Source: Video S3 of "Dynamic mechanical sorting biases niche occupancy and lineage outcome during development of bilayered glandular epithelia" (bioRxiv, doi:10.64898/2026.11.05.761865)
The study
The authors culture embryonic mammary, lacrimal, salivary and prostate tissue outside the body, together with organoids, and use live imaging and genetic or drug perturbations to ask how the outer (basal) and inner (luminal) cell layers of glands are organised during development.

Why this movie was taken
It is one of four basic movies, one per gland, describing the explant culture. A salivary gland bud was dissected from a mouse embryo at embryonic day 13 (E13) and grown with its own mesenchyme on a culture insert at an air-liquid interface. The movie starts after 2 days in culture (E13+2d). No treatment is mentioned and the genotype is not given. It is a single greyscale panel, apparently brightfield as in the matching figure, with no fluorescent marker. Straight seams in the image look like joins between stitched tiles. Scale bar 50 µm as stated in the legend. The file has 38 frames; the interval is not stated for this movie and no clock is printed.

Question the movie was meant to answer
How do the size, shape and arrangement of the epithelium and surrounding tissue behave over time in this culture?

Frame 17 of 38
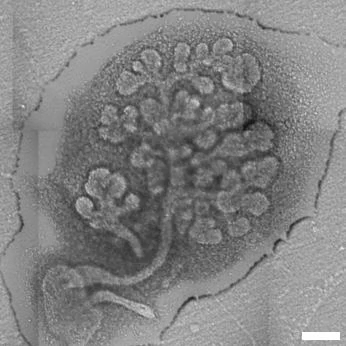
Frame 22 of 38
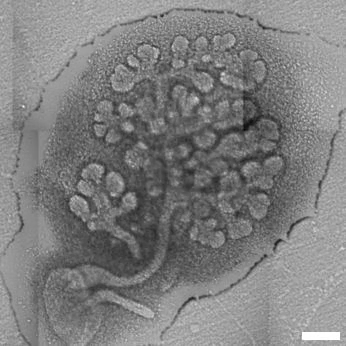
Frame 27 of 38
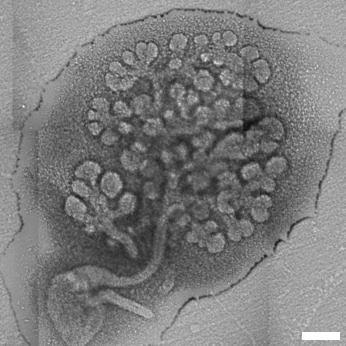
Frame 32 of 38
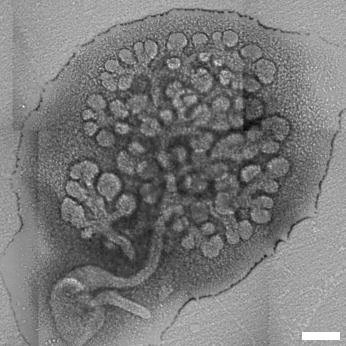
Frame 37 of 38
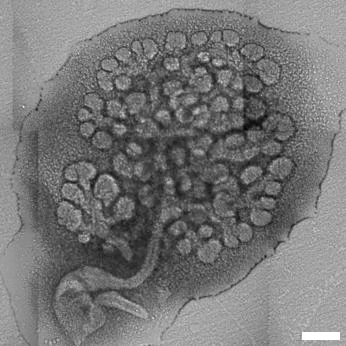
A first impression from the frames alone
Sister buds from one cleft follow very different branching schedules, with repeated clefting only on the outward-facing side. Seen: the first large bud on this stalk divides around frames 16-20. Its outward-facing daughter divides again by about frame 20-21, and one product, the fan, clefts again by about frame 34. Its sister, facing the main duct, rounds up, enlarges and does not divide through frame 38. The small bud beside that sister also faces inward and only swells from about frame 4 to 38, while the outward-facing left bud pinches and later clefts again. Known: FGF supply, matrix assembly and tissue mechanics influence clefting. Inference: cleft timing may be biased by local surroundings, such as thinner or fresher mesenchyme on the free side and dense mesenchyme near the duct, rather than by an intrinsic clock or bud size alone. This is one cluster with few buds, so chance is possible.

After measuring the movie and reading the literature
Sister salivary buds split on different schedules
In one cultured mouse salivary gland, a bud on the outer side of a small cluster kept splitting while its inward-facing sister only grew, but the sister started smaller, buds elsewhere in the gland do not strictly follow the facing direction, and uneven splitting with more at the gland edge has already been published.

Tests that could not be made come first. The claim needs bud pedigrees in 3D from several glands, with facing, volume and mesenchymal density measured. This is one explant in one brightfield plane, and none of the 4 other movies opened has a comparable sister pair. An outline-concavity test for hidden clefts failed its own positive controls, so 'undivided' rests on the eye.

Salivary buds multiply by clefting: a bud is split, the parts grow and split again. The first reader saw, in a small cluster on a thin stalk (probably the sublingual rudiment), that buds facing open mesenchyme kept splitting while two facing the main duct did not.

Within that cluster the contrast is mostly there: 3 of 4 outward buds cleft and 0 of 2 inward ones do. The large bud is notched at about frames 14-16 and three-lobed by 17-19, which is closer to one uneven three-way split than two rounds. The fan clefts at about frames 28-34. The inner sister rounds up and grows without a visible notch to frame 38, though a faint internal line at 36-38 could be a late cleft or overlap.

The rule does not extend to the main gland. Of the buds inspected there, 2 of 5 outward ones cleft and 2 of 3 inward or interior ones do.

Bud size is a strong confounder. After the split the inner sister is 318 square pixels and the outer daughter about 533. The fan and left bud cleft at about 400-470; the sister stays at or below about 430 until frame 30, and the small inner bud ends at 365. But size is not a threshold: the parent clefted at 820-925, an interior bud at about 360-387, an outward bud is undivided at 414-434, and the sister lags for the last 6 frames. Crowding, chance or a hidden cleft could explain that lag. FGF supply, matrix and mesenchymal density were not measured; no cause is tested.

The source paper shows this explant in Fig. 1B with the sister visible, without comment; the passages and figures read concern cell sorting.

The general phenomenon is in print. In time-lapsed salivary explants some tips made as many as four rounds of branching and others none, with peripheral end buds branching more readily, and a model has nearby ducts delaying tips (PMC10256724). What is left here is one anecdotal sister pair, and the open question of whether facing delays clefting at matched volume.

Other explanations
1) Proximity delay (neighbouring ducts and buds slow a tip; edge tips branch more): published for this gland, fits 0 of 2 inward cluster buds clefting and the sister's lag; against it as sole cause, 2 of 3 inward or interior main-gland buds cleft and 3 of 5 outward ones do not. About 45% that it contributes (can coexist with size).
2) Facing direction or fresher outer mesenchyme (first reader's reading): fits 5 of 6 cluster buds but not the main gland (outward 2 of 5, inward 2 of 3); confounded with size and crowding; FGF, matrix and mesenchymal density are not visible. About 10% as main cause.
3) Hidden late cleft in the sister: the internal line at f36-38 allows it; the solidity test is too insensitive to exclude it. About 25%.
4) Imaging artefact: under 3%; no splice, and no stitch seam crosses these cluster buds.

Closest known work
PMC10256724 (opened passages), nearest: time-lapse of cultured salivary explants; after 40 hours some tips had made as many as 4 rounds of branching and others none, and peripheral end buds branched more readily than those remote from the boundary; a model in which tips near ducts are delayed, not stopped; EdU enriched at the periphery. Same: unequal schedules in salivary explants, edge favoured. Differs: gland-wide statistics, no named sister pair in a probable sublingual cluster, and no test of facing against bud size in the passages read. Left as new: one anecdotal sister pair.
PMC5954160 (opened passages): peripheral VDCC-ERK growth drives clefting by buckling; no sister asymmetry in the passages read.
PMC3836695, PMC5610190: abstracts only.

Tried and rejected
Facing-direction rule: rejected as general by main-gland counts (outward 2 of 5, inward 2 of 3) and the quiet outward finger. Fixed size threshold: rejected (parent 820-925, I3 about 360-387, O3 undivided at 414-434). Solidity as a cleft detector: run, but it failed its positive controls (parent, fan, I3), so it is not used as evidence. Splice artefact: rejected. Inward bud I1 outline unstable (202-440), area not used. Mesenchyme density from grey level not attempted: shading and thickness confound it. The bud census is by eye, not exhaustive or blinded; no statistics are claimed.

